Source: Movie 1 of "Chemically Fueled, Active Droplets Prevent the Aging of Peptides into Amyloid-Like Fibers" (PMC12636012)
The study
The authors work with a short synthetic peptide, Ac-(FY(OMe)RCG)2D-OH, in a cell-free buffer. A carbodiimide fuel, EDC, converts its C-terminal aspartate into an anhydride, changing the net charge from -2 to 0; the anhydride hydrolyses back in water. They study how this reaction cycle affects the way the peptide assembles.

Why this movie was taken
It is part of the basic description of the fuelled peptide. The stated conditions are 5.0 mM peptide in 200 mM MES buffer, pH 5.3, with EDC added; the EDC dose for this movie is not given. An NBD-labelled version of the peptide is the dye, shown in false colour from black/blue (low) to yellow/white (high; scale 4 to 62). The paper calls the round bright objects coacervate droplets. Single confocal field; printed clock 02:30 to 16:44, apparently min:s, its zero point not stated; playback 18x. Scale bar 5 µm.

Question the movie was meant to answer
How do the number, size, shape and brightness of the labelled peptide objects behave over time after a single addition of fuel?

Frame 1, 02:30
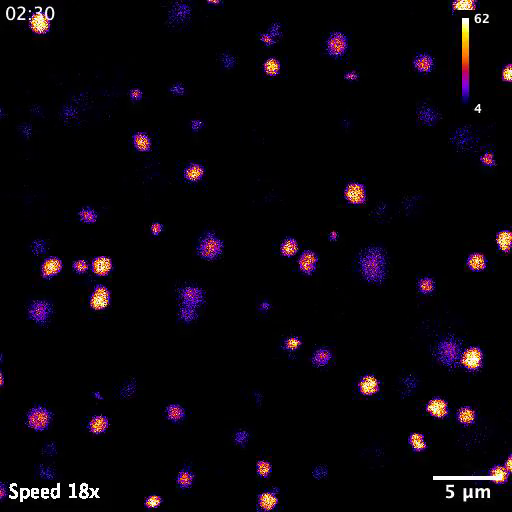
The system is a cell-free peptide solution driven by a chemical reaction cycle. Each peptide joins aromatic residues (F, Y(OMe)), arginines and cysteines to a C-terminal aspartate carrying two carboxylates. EDC closes these into an anhydride, removing their negative charge; water reopens it. In related fuelled peptides, losing this charge lowers solubility, so assemblies last only while activation keeps pace with hydrolysis. Here aromatic stacking, cation–π contacts and hydrophobic attraction probably hold the activated peptide together, and the cysteines could add disulfide links. The movie asks what one dose of fuel does to the assemblies: whether they grow, fuse, change shape or dissolve as EDC runs out.

At 02:30 the peptide has already separated into a dense and a dilute phase, so nucleation came before filming. Dozens of discrete, mostly round bodies, the sharp ones about 1–1.5 µm across, concentrate the NBD-peptide, while the solution between them is nearly dark. Roundness suggests liquid with surface tension but does not prove it. A few lie in close pairs or look slightly elongated, perhaps touching or about to fuse. The broad, dim bodies are probably droplets above or below the focal plane, so brightness here does not simply report peptide content.

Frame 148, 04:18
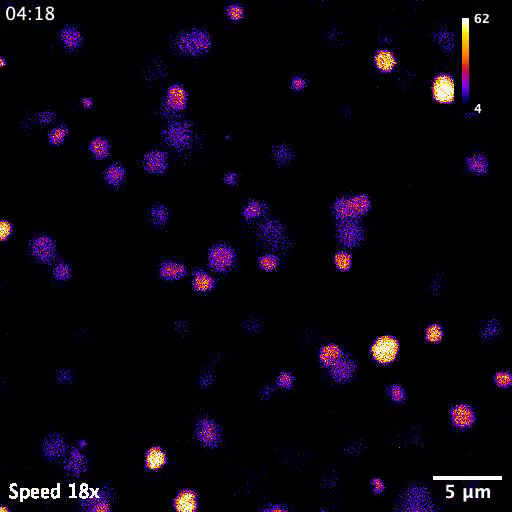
The droplets persist while drifting freely, and the population is coarsening modestly at most. None can be followed securely from sample to sample; Brownian motion alone can carry a micrometre-sized droplet several micrometres in under 20 s, and flow may add to this. Droplets therefore enter and leave the focal plane, so the fewer bright ones at 04:18 do not show loss of peptide.

The largest sharp droplets now reach about 2 µm, up from roughly 1.5 µm. Coalescence or continued uptake of activated peptide could explain this, but so could larger droplets settling into view.

Droplets also meet: at 04:01 several, similarly bright, form a chain with its lobes still distinct, and pairs remain at 04:18. Some may simply overlap in depth, and no complete fusion can be traced. If they truly touch, merging is probably slow, perhaps because the dense phase is viscous. Total labelled area stays near 4% of the field throughout, so the dense phase is holding steady and fuel probably still sustains the anhydride. The dilute phase falls below the displayed range, so its darkness cannot show how much peptide is dissolved.

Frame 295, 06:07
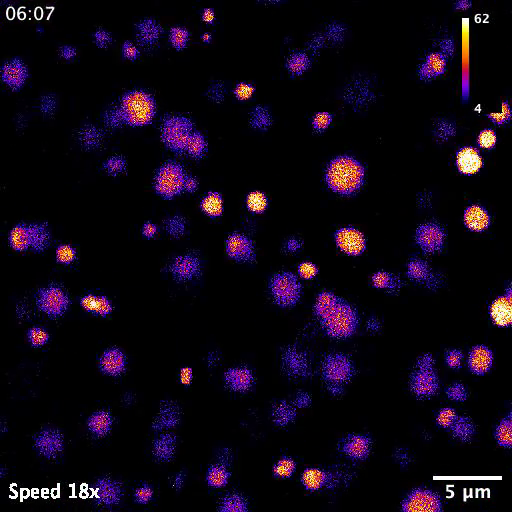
Droplets are probably coarsening while the fuel still keeps the peptide phase-separated. The largest sharp ones now reach about 2.7 µm, against roughly 2 µm at 04:18, which is about 2.5 times the volume, or the contents of two or three former large droplets. Large, round, bright examples recur from 04:54 on, which strengthens the case for growth, although settling of larger droplets into the focal plane would look similar. What is probably one such droplet keeps its size from 05:12 to 06:07, so growth may come in merging steps rather than by steady uptake of peptide.

More droplets are in focus than at 04:18, roughly 45–60 against 35, and around 05:30 several already hold fixed positions, probably resting near the glass. Settling is therefore a likely source of the rise, and new nucleation need not be involved.

Contacts remain common: at 05:32 four droplets line up with distinct lobes, and at 06:07 a small lobe joins a larger body without a dark gap. That may be a fusion under way or overlap in depth; no merger is traced to completion. Small droplets persist alongside the larger ones, and nothing suggests net dissolution.

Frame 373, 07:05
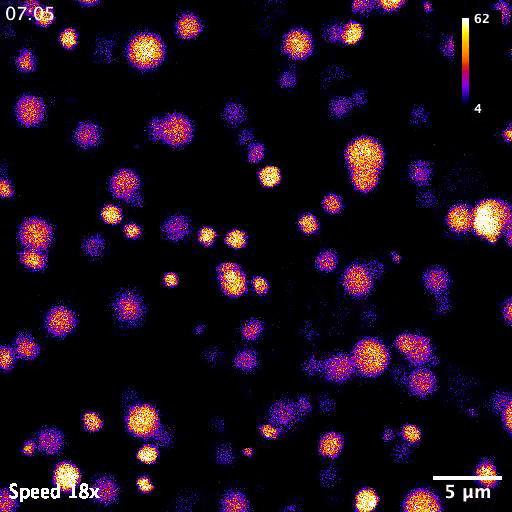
Droplets keep accumulating in the imaged plane, from about 47 in focus to about 60, and those above 2 µm become somewhat more common, although the largest are still about 2.7–2.9 µm across. Phase separation therefore still holds, and settling probably supplies much of the increase.

Several large droplets now stay nearly in place for half a minute or more while smaller, brighter ones move past. They have probably settled on or near the glass, in contrast to the early free drift.

Their neighbours come and go. The large droplet in the close-up probably has a small lobe at lower left at 06:16, another at upper left by 06:27 and none at 06:36. This weakens the reading of such lobes as fusion: many are probably passing droplets, overlapping in depth or touching without merging. Another large droplet behaves differently: a smaller one reaches it at about 06:45–06:49 and probably stays at its edge until 07:05, when the two form a peanut shape. Extra brightness where they overlap, as at 06:56, fits stacked fluorescence, so they were then still separate. Some merging remains possible, since absorbing a 1 µm droplet would widen a 2.7 µm one by only about 2%.

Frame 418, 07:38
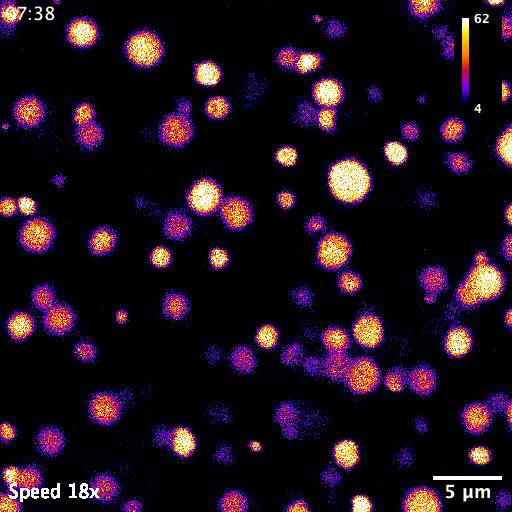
The droplets do fuse, and the dense phase then behaves as a viscous liquid. One nearly stationary large droplet gives the best evidence so far: at 07:05 it is a peanut shape with lobes of about 2.7 and 2.1 µm; from about 07:14 it is a single ovoid without a neck, still about 1.1 times longer than wide at 07:27, and it is round by 07:34, about 3.1 µm across. Two spheres of those sizes would merge into one of about 3.1 µm, so the volume fits. Surface tension would drive the rounding, and the nearly 30 s it takes suggests that viscous flow resists it. A lobe drifting away beneath would not explain the enlarged final sphere.

Growth therefore advances at least partly by occasional mergers, while other contacts keep distinct lobes. The field also brightens sharply. Settled droplets in the upper left and left brighten together, some by half or more, while widening only slightly, so a shift of the focal plane toward them is likelier than sudden peptide enrichment, and some of the added bright droplets are probably better focused ones. Nothing indicates dissolution.

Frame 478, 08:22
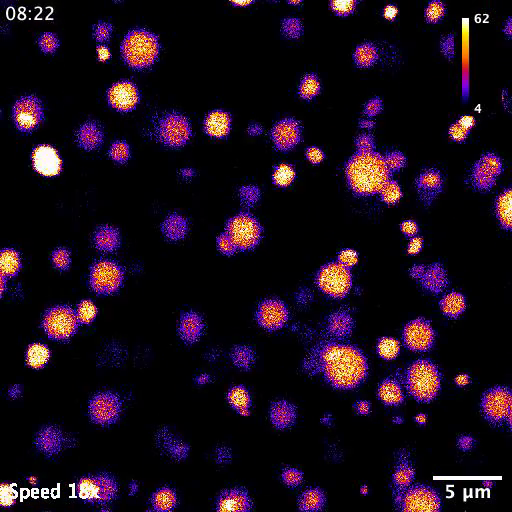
Coalescence continues, now with a second well-resolved merger. In the settled cluster in the lower half, a droplet of about 2.6 µm and a roughly 2.1 µm neighbour are distinct lobes at 07:38, a single ellipse by 07:54 and nearly round by 08:00, about 3.1 µm across. Conserved volume predicts about 3.0 µm. Rounding again takes tens of seconds or less, which supports a viscous liquid that relaxes under surface tension. Nearby, an ovoid droplet at 08:22 may be another merger, though its history is less clear.

Contact alone does not ensure fusion. The earlier fused droplet stays near 3.1 µm while partners pass, and at 08:22 it carries several distinct lobes, some perhaps only overlapping in depth.

The settled droplets dim together by 08:11–08:22 while their visible diameters change little. A slight focal shift would explain this best; bleaching or peptide loss is possible, but the persistent sizes give no sign of dissolution.

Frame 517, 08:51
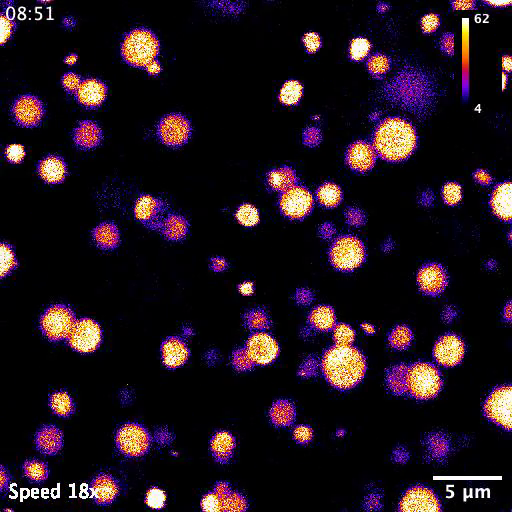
Over these 29 s most contacts fail to become fusion, but one settled droplet at the right edge enlarges, probably by merging. It is about 2.5 µm across until roughly 08:36, with dim neighbours touching it, and between about 08:42 and 08:49 becomes a brighter, round-edged body about 3.3 µm across. Part of it lies outside the field, so the partner was not fully seen.

The fused droplet in the upper right loses its satellite lobes within about 5 s, then stays near 3.1 µm as it drifts roughly 3 µm and meets another droplet. Those lobes were probably passing or overlapping neighbours, and the droplet is no longer held near one place, so any attachment to the glass was weak or absent.

In the lower cluster, the 3.1 µm merger product looks round again but is no larger. The nearby ovoid I offered as another merger at 08:22 is now round at about 2.5 µm, with a dim partner beside it; since visitors come and go there, overlap is at least as likely.

The settled upper-left droplets brighten again at constant diameter, so their earlier dimming was probably a focal shift, not bleaching or peptide loss. Phase separation still holds, and coarsening waits on rare contacts that last or drain enough to merge.

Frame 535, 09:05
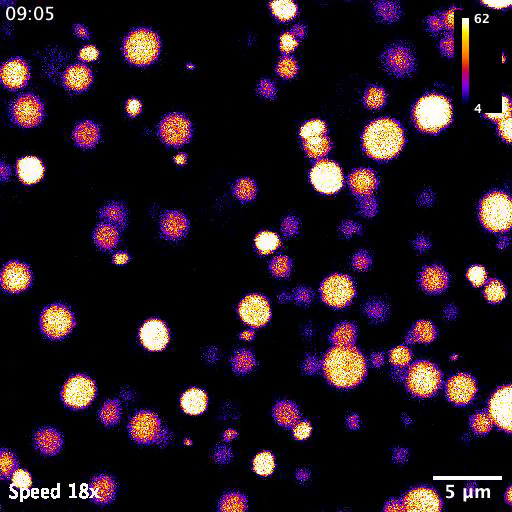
Droplets meet often over these 14 s but rarely commit to fusion, so coarsening pauses while phase separation holds. The mobile 3.1 µm droplet keeps a roughly 2.2 µm partner at its edge from 08:51 to 09:02. The partner shifts around its lower side without forming a broad neck, and a gap separates them by 09:05. In the lower left, two droplets that looked joined at 08:51 part within about 3 s, the settled one keeping its size.

If these were true contacts, even about 11 s together does not ensure merging, which qualifies my emphasis on contact duration. A thin solution film that drains slowly, or residual surface charge, may hold the droplets apart; overlap in depth remains possible.

A broad haze above the large droplet probably became a sharp, saturated 2.8 µm body within about 5 s as that droplet entered focus, so sudden brightening is not peptide uptake. The settled 3.1 µm merger product is unchanged.

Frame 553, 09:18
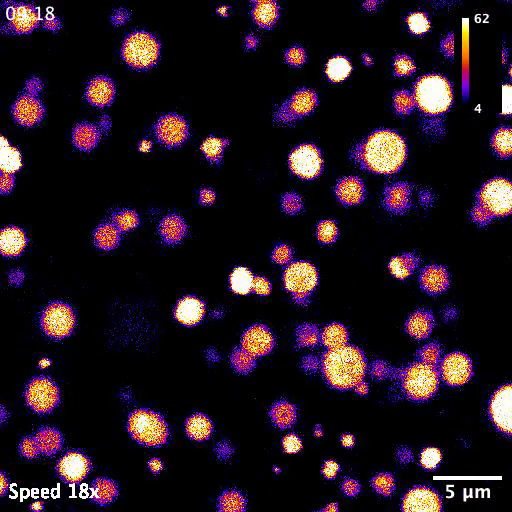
Encounters still outnumber mergers, so over these 13 s the droplets coarsen little and the peptide stays phase-separated. The mobile 3.1 µm droplet gains a bright smaller partner by 09:09, keeps it at its edge until about 09:14 and has lost it by 09:16, with no change in diameter. If they truly touched, this is another contact that did not fuse, consistent with the barrier suggested at 09:05.

The best candidate for a merger is the settled lower-left droplet. It was nearly round, about 2.2 µm, at 09:05, has small neighbours by 09:11–09:14, and is now an ellipse of about 3.1 by 2.4 µm. Its brighter patch to one side, however, also fits a second droplet overlapping in depth. Rounding at a larger diameter would favour fusion; separation would favour overlap.

The settled 3.1 µm merger product keeps its size while small lobes shift around it. Other settled droplets also hold their diameters, so there is no sign of dissolution.

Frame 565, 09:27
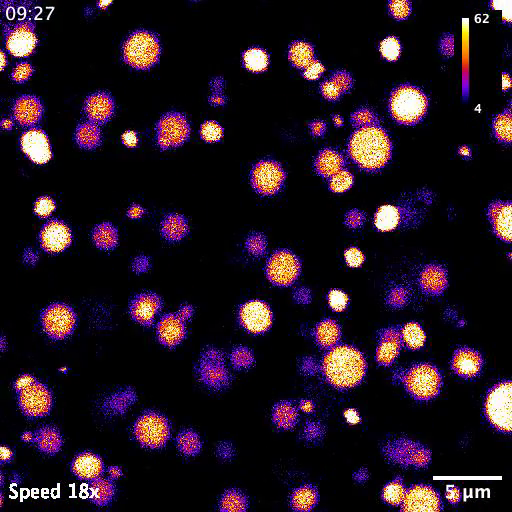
The settled lower-left droplet probably completed a merger, so coarsening continues through occasional fusions among many failed contacts. From the ellipse at 09:18, it is round by about 09:25 at roughly 2.4 µm, against about 2.2 µm at 09:05, while settled droplets elsewhere change by only a few per cent. A partner of about 1.5 µm would account for that gain, and the rounding fits surface tension reshaping a viscous liquid. The case is weaker than for the two earlier mergers: the ellipse covered more area than the final sphere, and a separate-looking lobe sits beside the droplet at 09:22, so part of the elongation was a neighbour overlapping in depth.

Elsewhere, contacts stay unproductive. The mobile 3.1 µm droplet exchanges small partners without growing, and the settled 3.1 µm droplet keeps a distinct lobe on its upper edge throughout. Near the left edge, a bright elongated body of about 2.7 by 2.1 µm could be a new merger, but this is its first clear view. Settled droplets do not shrink measurably over these seconds, so dissolution is still not evident.

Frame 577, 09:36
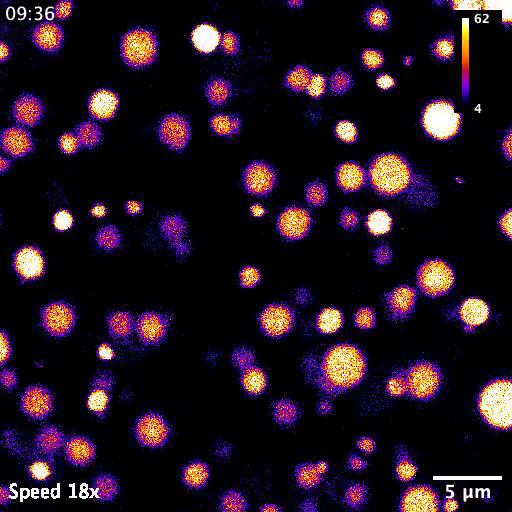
Encounters continue to outnumber mergers over these 9 s, and the dense peptide phase persists. Two droplets beside the mobile 3.1 µm one probably explain why an ovoid outline alone is weak evidence: distinct at 09:27, they look like one neckless body at 09:29, then are apparently two again by 09:31. Overlap in depth fits better than fusion followed by separation. One of them then probably meets the 3.1 µm droplet at 09:34, but a narrow boundary remains at 09:36.

The settled 3.1 µm droplet's long-standing upper partner has now moved off, leaving a clear gap. If they truly touched, the barrier to fusion survived many seconds.

The elongated body at the left edge is round by 09:36, about 2.4 µm across, consistent with relaxation after a merger, though overlap or motion during scanning remains possible. A 2.7 µm droplet at mid-right replaces a dimmer 2.1 µm one, more likely through entry into focus than growth. Settled droplets keep their sizes, so dissolution is still not evident.

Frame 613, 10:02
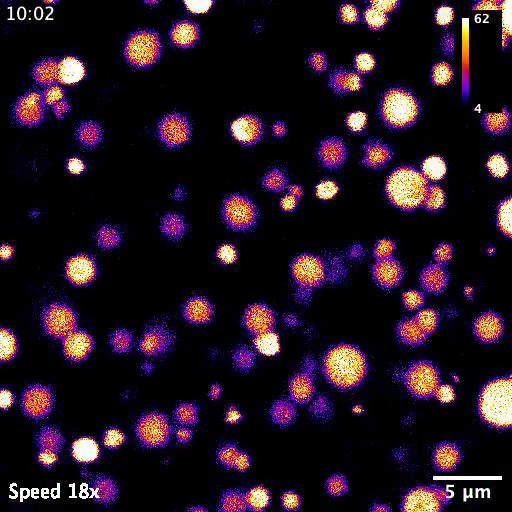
Contacts again outnumber mergers over these 26 s, and the population coarsens little while the peptide stays phase-separated. The field is now about as crowded as it has been, with roughly 80 droplets in focus. The mobile 3.1 µm droplet passes a run of partners: a bright lobe at its edge at 09:49 is gone by 09:54, another appears by 09:58, and two neighbours flank it at 10:02. It remains about 3 µm throughout, so none has added detectable volume.

The central cluster shows how easily overlap imitates fusion. A roughly 2.3 µm droplet carries a brighter neighbour at 09:49, is alone and round at 09:51, and forms part of a two-lobed body of about 3.4 by 2.3 µm at 09:54. A round, brighter droplet of about 2.5 µm follows at 09:56, but by 09:58–10:02 the diameter is back near 2.3 µm. The lobes vanish within about 2 s, far faster than the rounding seen in the clear mergers, and no lasting volume is gained.

The settled 3.1 µm merger product has shed its satellites without growing, so they were neighbours, not material being absorbed. Other settled droplets keep nearly the same diameters, so fuel depletion is not yet visibly dissolving them.

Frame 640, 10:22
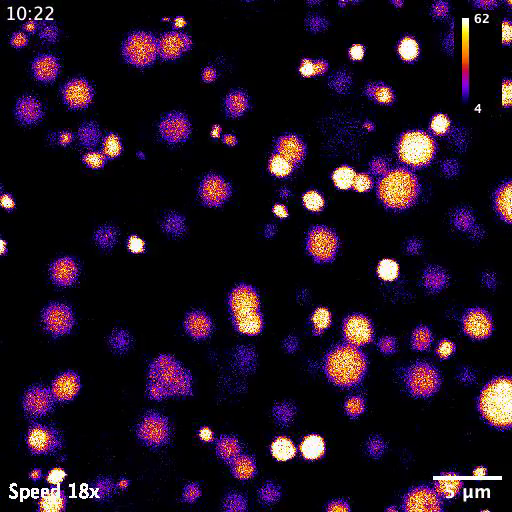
Encounters still outnumber mergers, and the peptide remains phase-separated without measurable coarsening. The mobile 3.1 µm droplet loses its two 10:02 partners by 10:09. Another mobile droplet, about 2.7 µm, then stays close to it from 10:13 to 10:22, with a small partner between them at times. Both keep their diameters and round outlines, so a barrier to fusion, if they truly touch, operates between large droplets too.

The settled droplets dim together after 10:02, many by a third to a half, and look 10–20% narrower. Their synchrony resembles the dip near 08:15, so a focal shift explains it best, though peptide loss cannot be excluded from this interval alone. The settled 3.1 µm droplet exchanges neighbours without growing. A bright elongated body low in the field at 10:18 was probably two overlapping droplets, because two separate round ones lie nearby at 10:22.

Two new shapes could be mergers in progress: a peanut of about 3.8 by 2.4 µm near the centre, and a triangular body about 3.3 µm wide at lower left. The triangle's flat lower edge may reflect motion during scanning. Rounding into one larger sphere would support fusion.

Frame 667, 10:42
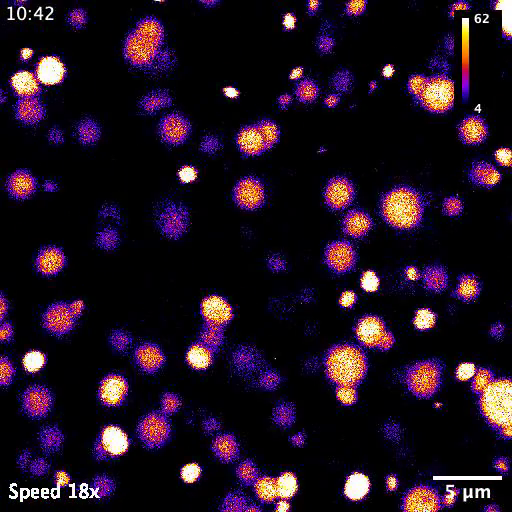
Fusion stays the exception over these 20 s, and the peptide remains phase-separated. Neither merger candidate from 10:22 is supported: by 10:27 separate, ordinary-sized droplets occupy those areas, with no enlarged sphere, so overlap or motion during scanning probably produced both shapes. The bright droplet beside the mobile 3.1 µm one has also left by then; another arrives by 10:29 and is clear by 10:31, and the larger droplet stays near 3 µm.

A small pair beside it is unresolved. Droplets of about 1.7 and 1.3 µm look like one ovoid at 10:27, a small body lies apart beneath a bright one at 10:33, and a round droplet of only about 1.6–1.8 µm remains by 10:40–10:42. Because it is no larger than the bigger member of the pair, overlap is at least as likely as fusion.

In the upper left, two droplets in contact since about 10:22 are now a bean of about 4 by 2.5 µm with a dim neighbour; rounding near 3.1 µm would support fusion. The settled droplets are still dimmer than at 10:02 but not progressively smaller, so dissolution is not evident.

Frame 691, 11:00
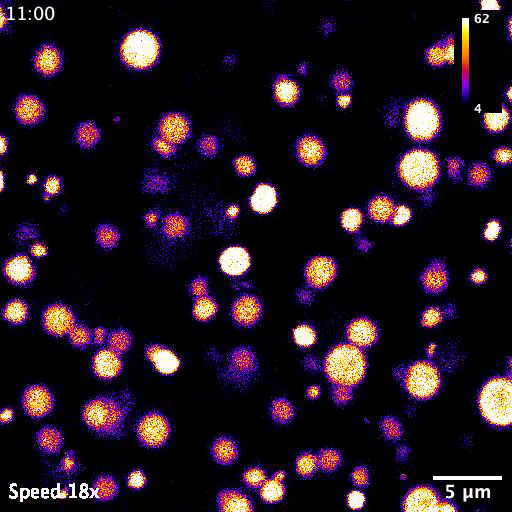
Coalescence continues, with the upper-left pair giving another well-supported merger. The bean of about 4 by 2.5 µm still shows two lobes at 10:45, has become a neckless ovoid by 10:49, and is nearly round by 10:53, staying so at about 2.9–3.0 µm through 11:00. Two droplets of roughly 2.4 µm would make a sphere that size. Rounding takes under about 10 s once the neck is lost, although the pair had stayed together earlier. The slow step is therefore probably getting the boundary to open; after that, surface tension quickly reshapes the viscous dense phase.

The new droplet also brightens strongly, but unfused settled droplets do too, so a return to a better focal position is likelier than peptide enrichment. Several of those unfused droplets are, however, about 5–12% narrower than when they were as bright near 09:05. That is a small difference, but focus does not readily explain it, and it may be the first hint that settled droplets are losing material while mergers still enlarge others.

Elsewhere contacts stay unproductive: the settled 3.1 µm droplet keeps or exchanges neighbours without growing, and the mobile one nears a bright, large droplet across a visible gap.

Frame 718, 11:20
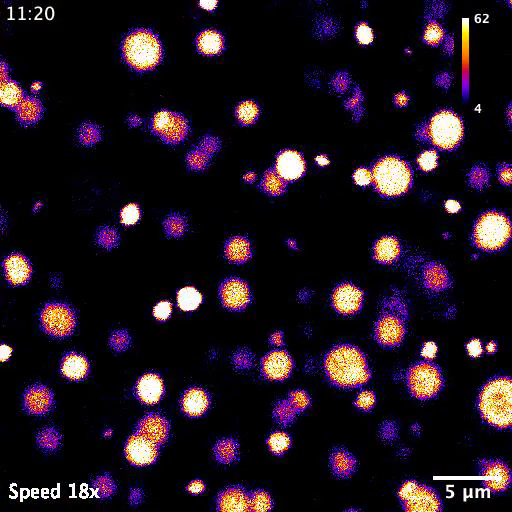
Failed encounters dominate these 20 s, so the dense phase coarsens little while the peptide remains phase-separated. The clearest test is a pair of droplets near 3 µm that were close neighbours at 11:00. They remain near each other through 11:16, but a clear gap separates them by 11:20, each still round and near its earlier size. The lower one looks slightly lobed around 11:11–11:13 and then loses the bulge without growing, so this was probably a passing small neighbour.

The settled 3.1 µm droplet behaves alike: a bright partner of about 2.3 µm sits on its upper edge at 11:02 and is clear by 11:07. Its new brighter bulge at 11:20 is therefore better read as overlap until it rounds up larger.

The upper-left merger product stays round at about 2.9 µm, a stable end state. At the right edge, the partly visible droplet that enlarged near 08:45 is now about 3.5 µm and its centre looks slightly dimmer than its rim. The settled droplets peak in brightness at about 11:05 and then begin to dim; most unmerged ones remain 5–15% narrower than at 09:05 at equal brightness, so slow loss of peptide is possible though not yet obvious by eye.

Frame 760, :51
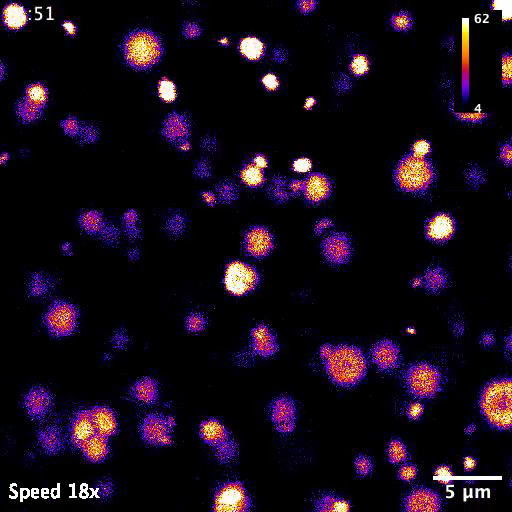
Encounters still outnumber mergers over these 31 s, and the peptide stays phase-separated, but the amount of dense phase in view has started to fall. Round droplets in focus drop by about a fifth, and smaller settled droplets lose up to half their brightness and look 10–20% narrower. The dip near 10:15 was about as deep and recovered, so a focal shift may contribute. Here, though, the largest settled droplets stay bright, and several smaller ones are narrower than when equally dim before, which fits the start of dissolution.

The settled 3.1 µm droplet resolves its 11:20 bulge as I expected: it is round again by 11:31 at about 3 µm, so the bulge was an overlapping or passing neighbour. The mobile large droplet nears another of about 2.7 µm at 11:36–11:40, but they part by 11:47 without joining. A three-lobed cluster at lower left is new, and its inner boundaries remain distinct.

The right-edge droplet, about 3.4 µm, develops a clear dim centre, falling to roughly 60% of its rim by 11:46, when the settled 3.1 µm droplet starts to look the same. In other fuelled droplets, the largest hollow out first as fuel runs low and the core loses activated peptide (PMC10582082). An optical effect or bleached dye replaced only from the rim is also possible.

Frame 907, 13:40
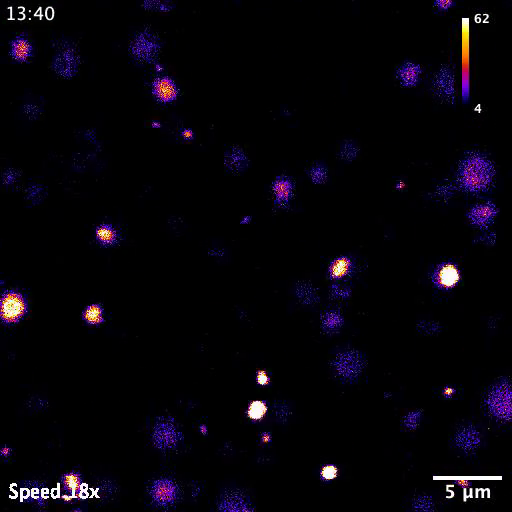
The peptide is now plainly dissolving. As EDC runs low, hydrolysis should outpace activation, restoring the aspartate's negative charges and sending peptide back into solution.

The smaller settled droplets never regain their 11:05 brightness and are almost gone by 13:10. The largest ones stay bright until about 12:27, then fade steadily. At half its own brightness, the upper-left merger product narrows from about 2.7 µm near 11:05 to 1.6 µm near 13:08, so it is shrinking as well as dimming. The labelled area falls from about 12% of the field near 12:20 to about 3% by 13:40. Free droplets become sparser too, and by 13:40 the largest bright ones are about 2 µm or less. Coarsening would have left fewer but larger droplets.

Settled droplets had regained their brightness near 11:05 after minutes of imaging, and many free ones still saturate the scale, so bleaching alone is unlikely; the remaining dense phase can stay peptide-rich while its volume shrinks. Released peptide would fall below the displayed range. The right-edge droplet and the settled 3.1 µm one keep dim centres until about 12:30, then fade as wholes. This fits cores losing activated peptide before the rim, but neither opens into a clear, growing vacuole.

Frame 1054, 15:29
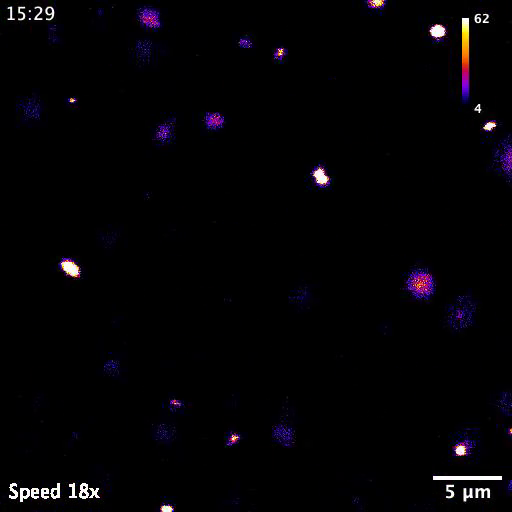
The dense phase keeps dissolving, which strengthens the reading from 13:40. The likely cause is that EDC can no longer replace the anhydride lost to hydrolysis, so the recharged peptide returns to solution.

Loss is gradual and uneven. A free droplet about 2.4 µm across still appears near the right edge at 14:15. From 14:35 on, the sharp droplets are mostly 1–1.5 µm. A settled droplet at lower left, identifiable by its fixed position, fades to a faint patch by 15:29. Others fade or disappear, so sinking out of focus cannot easily explain the whole loss. Counts still vary with drift: the right-hand region is nearly empty at 15:11, then holds several droplets at 15:29.

Small survivors still saturate the scale; at matched size, the brightest are at least as bright as at any earlier time, so droplets probably shrink while staying peptide-rich. One free droplet near the left edge, about 1.9 µm across, is a bright ring around a dim centre at 14:57, a good candidate for a vacuole of dilute phase, although it is caught in only one clear view. Elongated or two-lobed outlines of other survivors could come from contact or from fast motion during scanning, and do not establish fusion.

